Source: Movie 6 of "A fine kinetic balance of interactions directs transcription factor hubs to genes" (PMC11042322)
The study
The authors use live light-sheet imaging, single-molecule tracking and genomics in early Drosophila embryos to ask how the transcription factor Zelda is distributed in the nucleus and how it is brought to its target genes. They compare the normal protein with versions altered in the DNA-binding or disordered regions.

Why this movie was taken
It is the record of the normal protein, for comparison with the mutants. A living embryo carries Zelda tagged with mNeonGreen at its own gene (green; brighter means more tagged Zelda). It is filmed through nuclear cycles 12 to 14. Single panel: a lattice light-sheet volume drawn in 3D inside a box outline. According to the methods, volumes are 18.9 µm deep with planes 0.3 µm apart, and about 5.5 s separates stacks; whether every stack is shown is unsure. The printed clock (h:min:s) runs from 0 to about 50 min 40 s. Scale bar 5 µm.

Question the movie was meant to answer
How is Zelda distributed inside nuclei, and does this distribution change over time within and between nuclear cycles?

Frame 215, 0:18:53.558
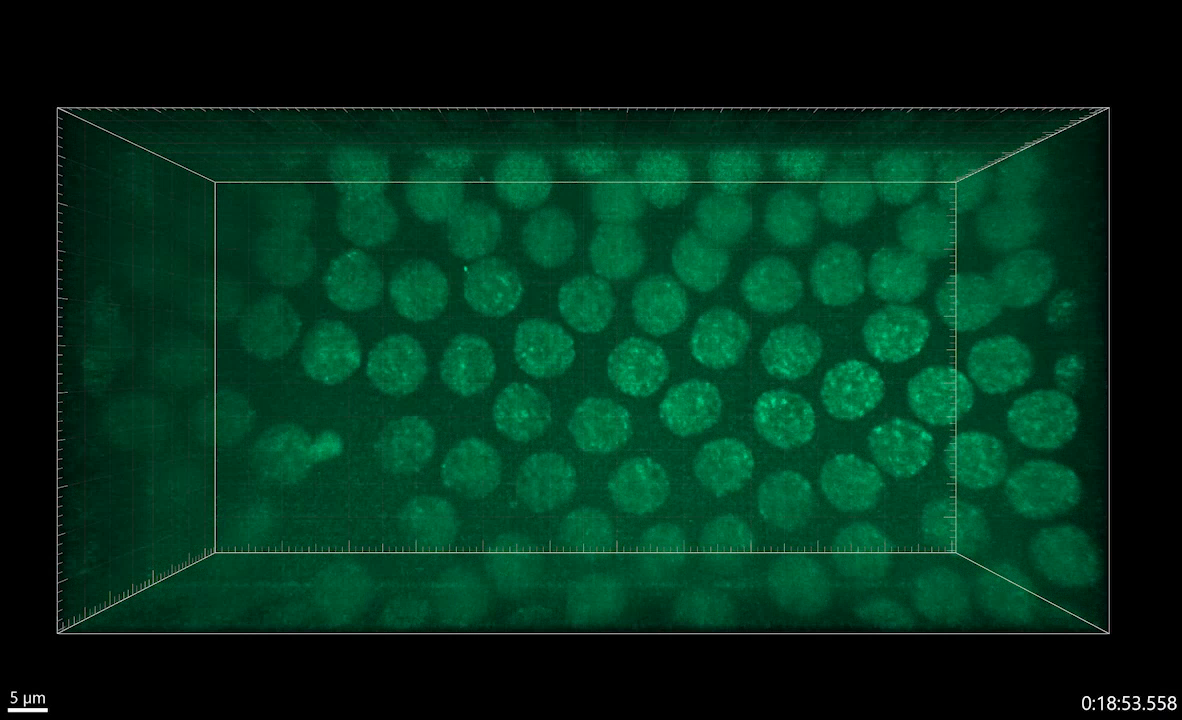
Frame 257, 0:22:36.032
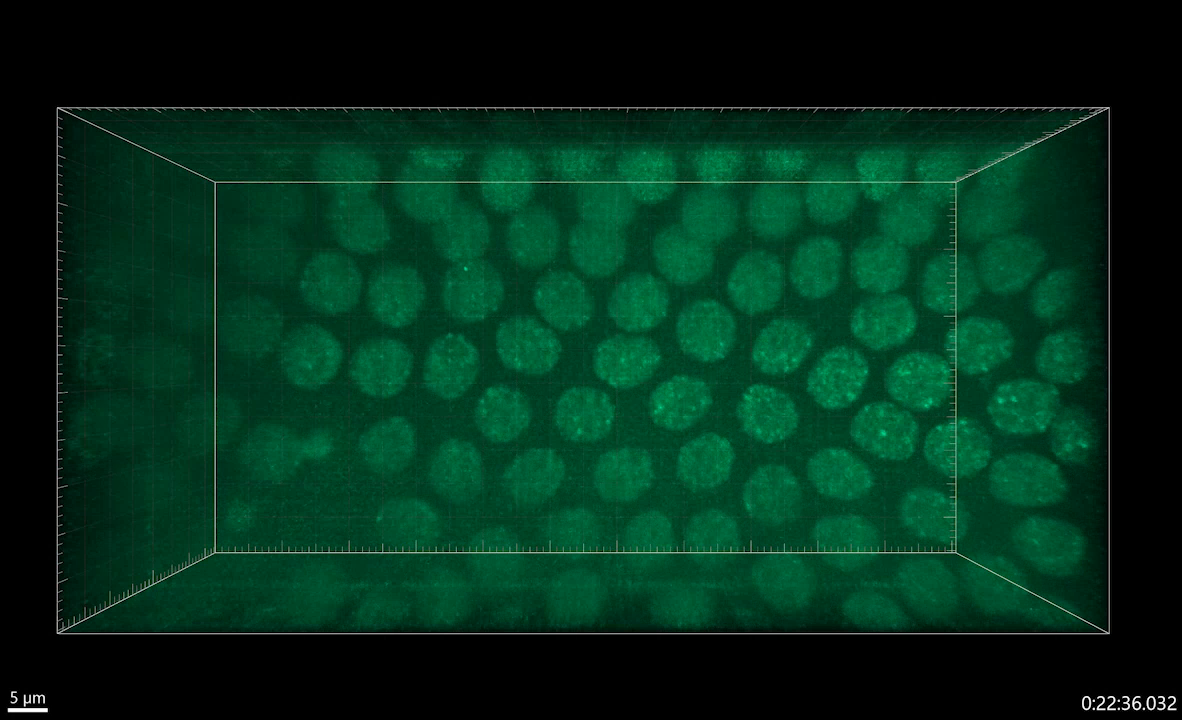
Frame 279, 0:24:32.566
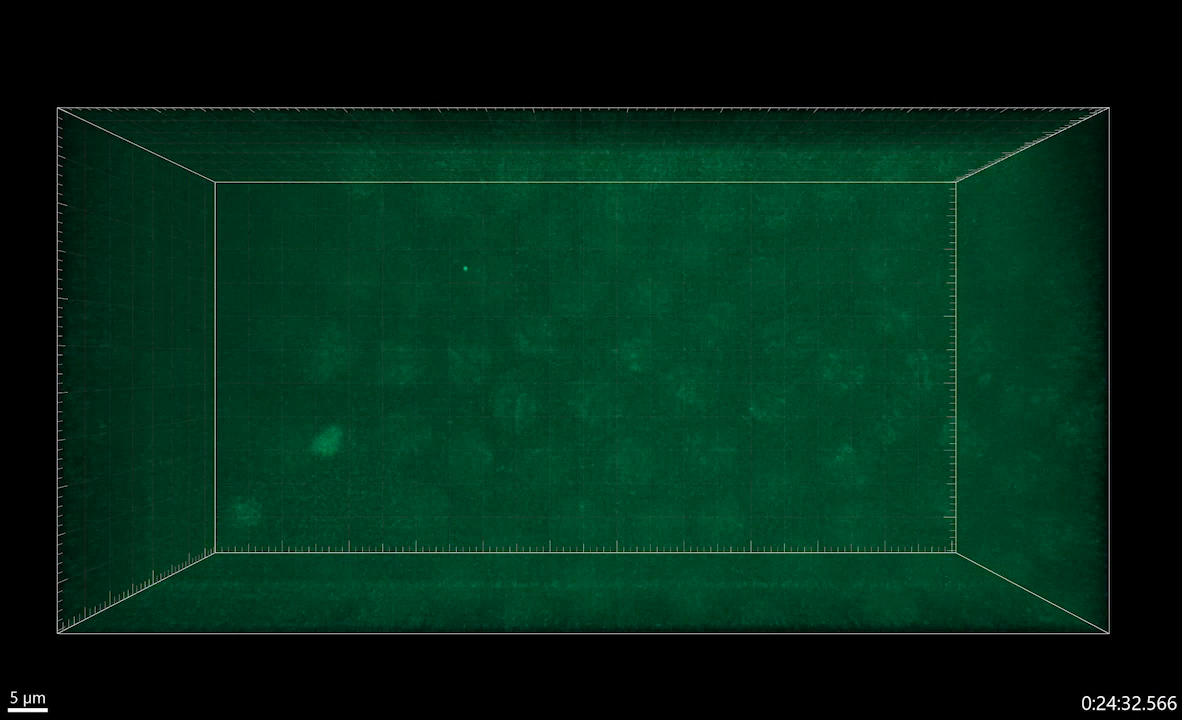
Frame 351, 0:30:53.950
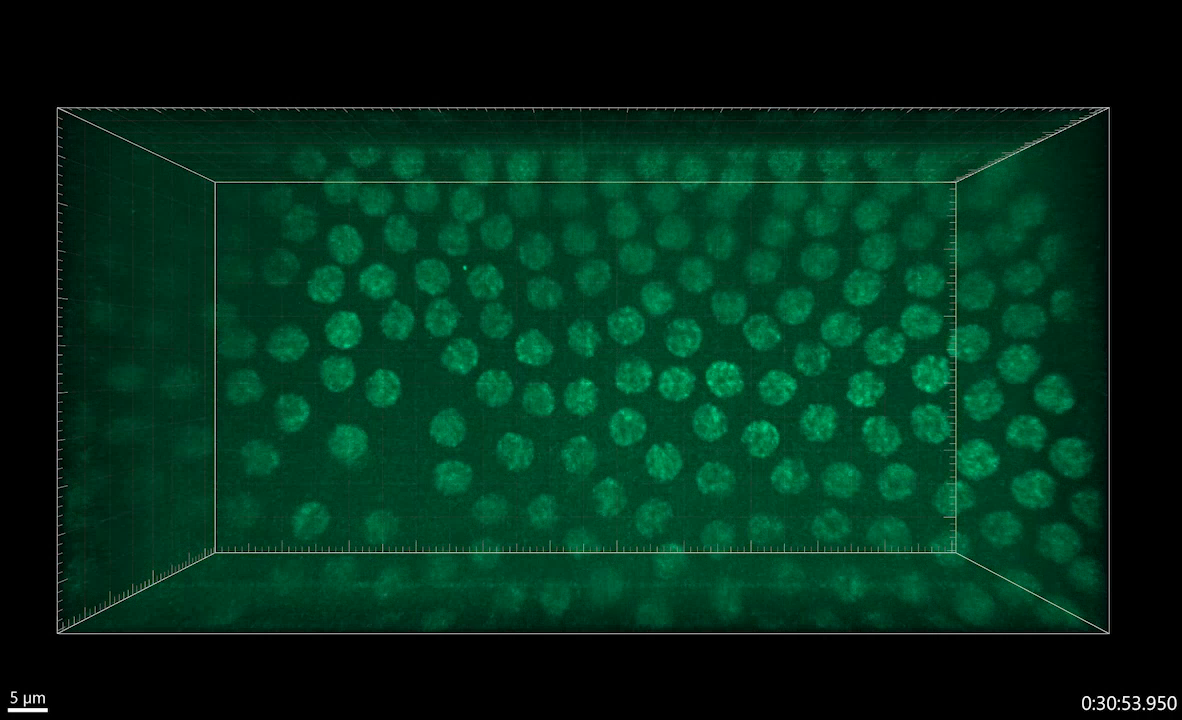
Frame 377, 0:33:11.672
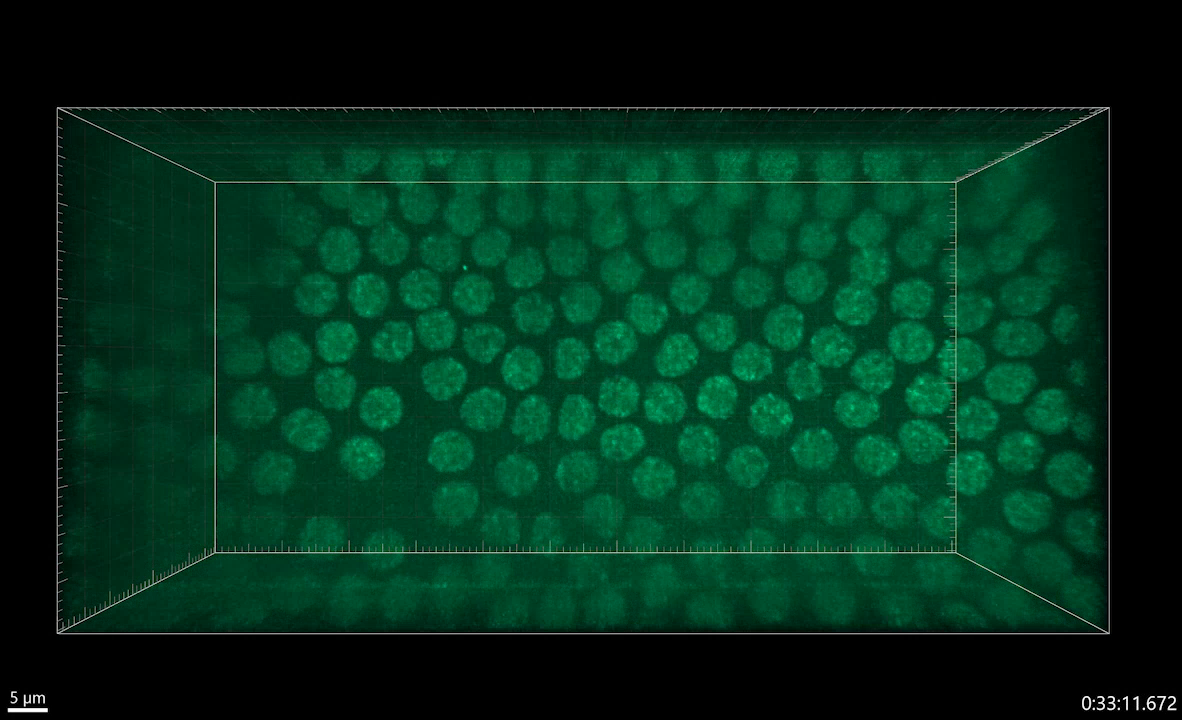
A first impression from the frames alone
The abnormal nucleus keeps its Zelda after the neighbours have emptied, then loses it late. Seen: at 24:32 it stands out while the nucleus it touched has nearly emptied; it is faint by about 26:00 and gone by 27:27. Known: nuclei here share a cytoplasm and normally lose Zelda as the envelope becomes permeable. Inference: its envelope opens late, or stays closed and takes up released Zelda, even though mitotic kinase activity in the surrounding cytoplasm should be similar. That would imply that mitotic release depends on a nucleus-intrinsic state such as damage, DNA content or centrosome loss. Sinking could explain the final loss.

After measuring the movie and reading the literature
One fused fly nucleus empties Zelda late
In one living fly embryo, one small nucleus that appears to have formed when two neighbouring young nuclei merged kept its Zelda protein about 100 seconds longer than 49 measured neighbours at the next mitosis; why it did so is untested.

The key tests could not be run: this movie has no marker for DNA, envelope, centrosomes or inert import, and the rendering hides depth. What follows concerns one merged nucleus in one embryo.

In the early fly embryo many nuclei share one cytoplasm and lose Zelda almost together at mitosis. The reported exception is real. At the cycle 13 mitosis, 49 of 49 tracked nuclei reach half of their Zelda at frames 267-276. The compact nucleus stays level until about frame 278 and reaches half near frame 290, about 103 s after the median and 74 s after the slowest. It is far above random background, and there are no duplicated frames.

Its history can be followed. Two lobes appear at frames 86-90, touch by 96, become a rod by 107-111 and one compact nucleus by 132. A failed division is the natural inference. The lobes did not fill unusually late once the left-right wave of filling was fitted, +2.8 frames against a scatter of 3.4, so a delay carried over from that division is not supported.

While it empties, its width hardly changes as the peak falls 60%, which favours leakage. It does drift about 8 px, toward the image centre, and shrinks at the very end, so some sinking is possible. A faint signal returns about 15 px away as neighbours refill; that it is the same nucleus is an inference.

Late envelope opening is the best reading. A cause inside the nucleus is weaker. The other visible body fades at nearly the same time, so lying outside the cortical layer may be what matters. Nor is late emptying a rule: in the cycle 12 mitosis 6 of 6 measured bodies kept 65-92% of their signal and did not empty. Three of four other movies show persistent bodies, some fading late, but none traced to a merged pair. Uptake of neighbours' Zelda is not established.

The source paper studies interphase hubs. Its text, Figs 1, 4 and S6 do not show or mention this. The nearest paper opened reports delayed telophase before pairwise loss of sister nuclei, and finds NLS-GFP import unaffected early in the interphase after failure. A remembered 1993 study of delayed individual nuclei was not found by search and may already cover it. What remains new is one timed late release. An import reporter, an envelope marker and depth-matched healthy nuclei would separate damage from position.

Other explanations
1. Position or depth: bodies outside the normal cortical layer respond later, whatever their own state. About 22%. For: 2 of 2 bodies fade late together; deep bodies in other movies are out of phase. Against: nothing decisive; the 6 of 6 cycle 12 bodies that do not empty show that such bodies do not all behave alike.
2. Sinking or leaving the volume. About 9%. For: 8 px drift toward the image centre, late shrinkage, dim diffuse return. Against: width constant while the peak falls 60%; signal returns nearby.
3. Envelope-less aggregate. About 4%. For: 6 of 6 cycle 12 bodies persist. Against: followed from two re-filling lobes, and it empties.
4. Zelda held on condensed or damaged chromatin after envelope opening. About 4%. For: no envelope marker. Against: signal fills an unchanged outline.
5. Display or tracking artefact: under 1%.

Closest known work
Nearest opened: PMC13197460, Nat Commun 2026. Same: in syncytial fly embryos, segregation defects and delayed telophase precede pairwise loss of sister nuclei at all tested temperatures; after mitotic failure, import of NLS-GFP in early interphase 14 is unaffected, while SLBP import is slower. Differs: in the passages read it follows the interphase after failure; it does not time release of a nuclear protein at the next mitosis. What is left as new: one timed late release at that next mitosis.
Not opened, abstract openings only: PMC3566930 (maternal MOF loss, mitotic asynchrony and chromatin bridges); PMC7948514 (unfinished replication delays envelope breakdown in Xenopus extract).
Leads: Iampietro 2014 (reference). From memory, Sullivan and colleagues 1993 on delays in individual syncytial nuclei followed by sister fusion and elimination; not found by search, and it could make this finding fully known.

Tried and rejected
Display change or repeated frames: rejected. Sinking as the whole cause of the loss: disfavoured, not excluded. Uptake of neighbours' Zelda: not separable from overlap. A delay already visible when the lobes refilled: not supported, within the scatter of other nuclei. Uniqueness to this nucleus: rejected. A general rule that such bodies empty late: rejected, 6 of 6 cycle 12 bodies did not empty. Automatic peak lists caught box edges, and one tracking run returned nothing; neither was used for counts.

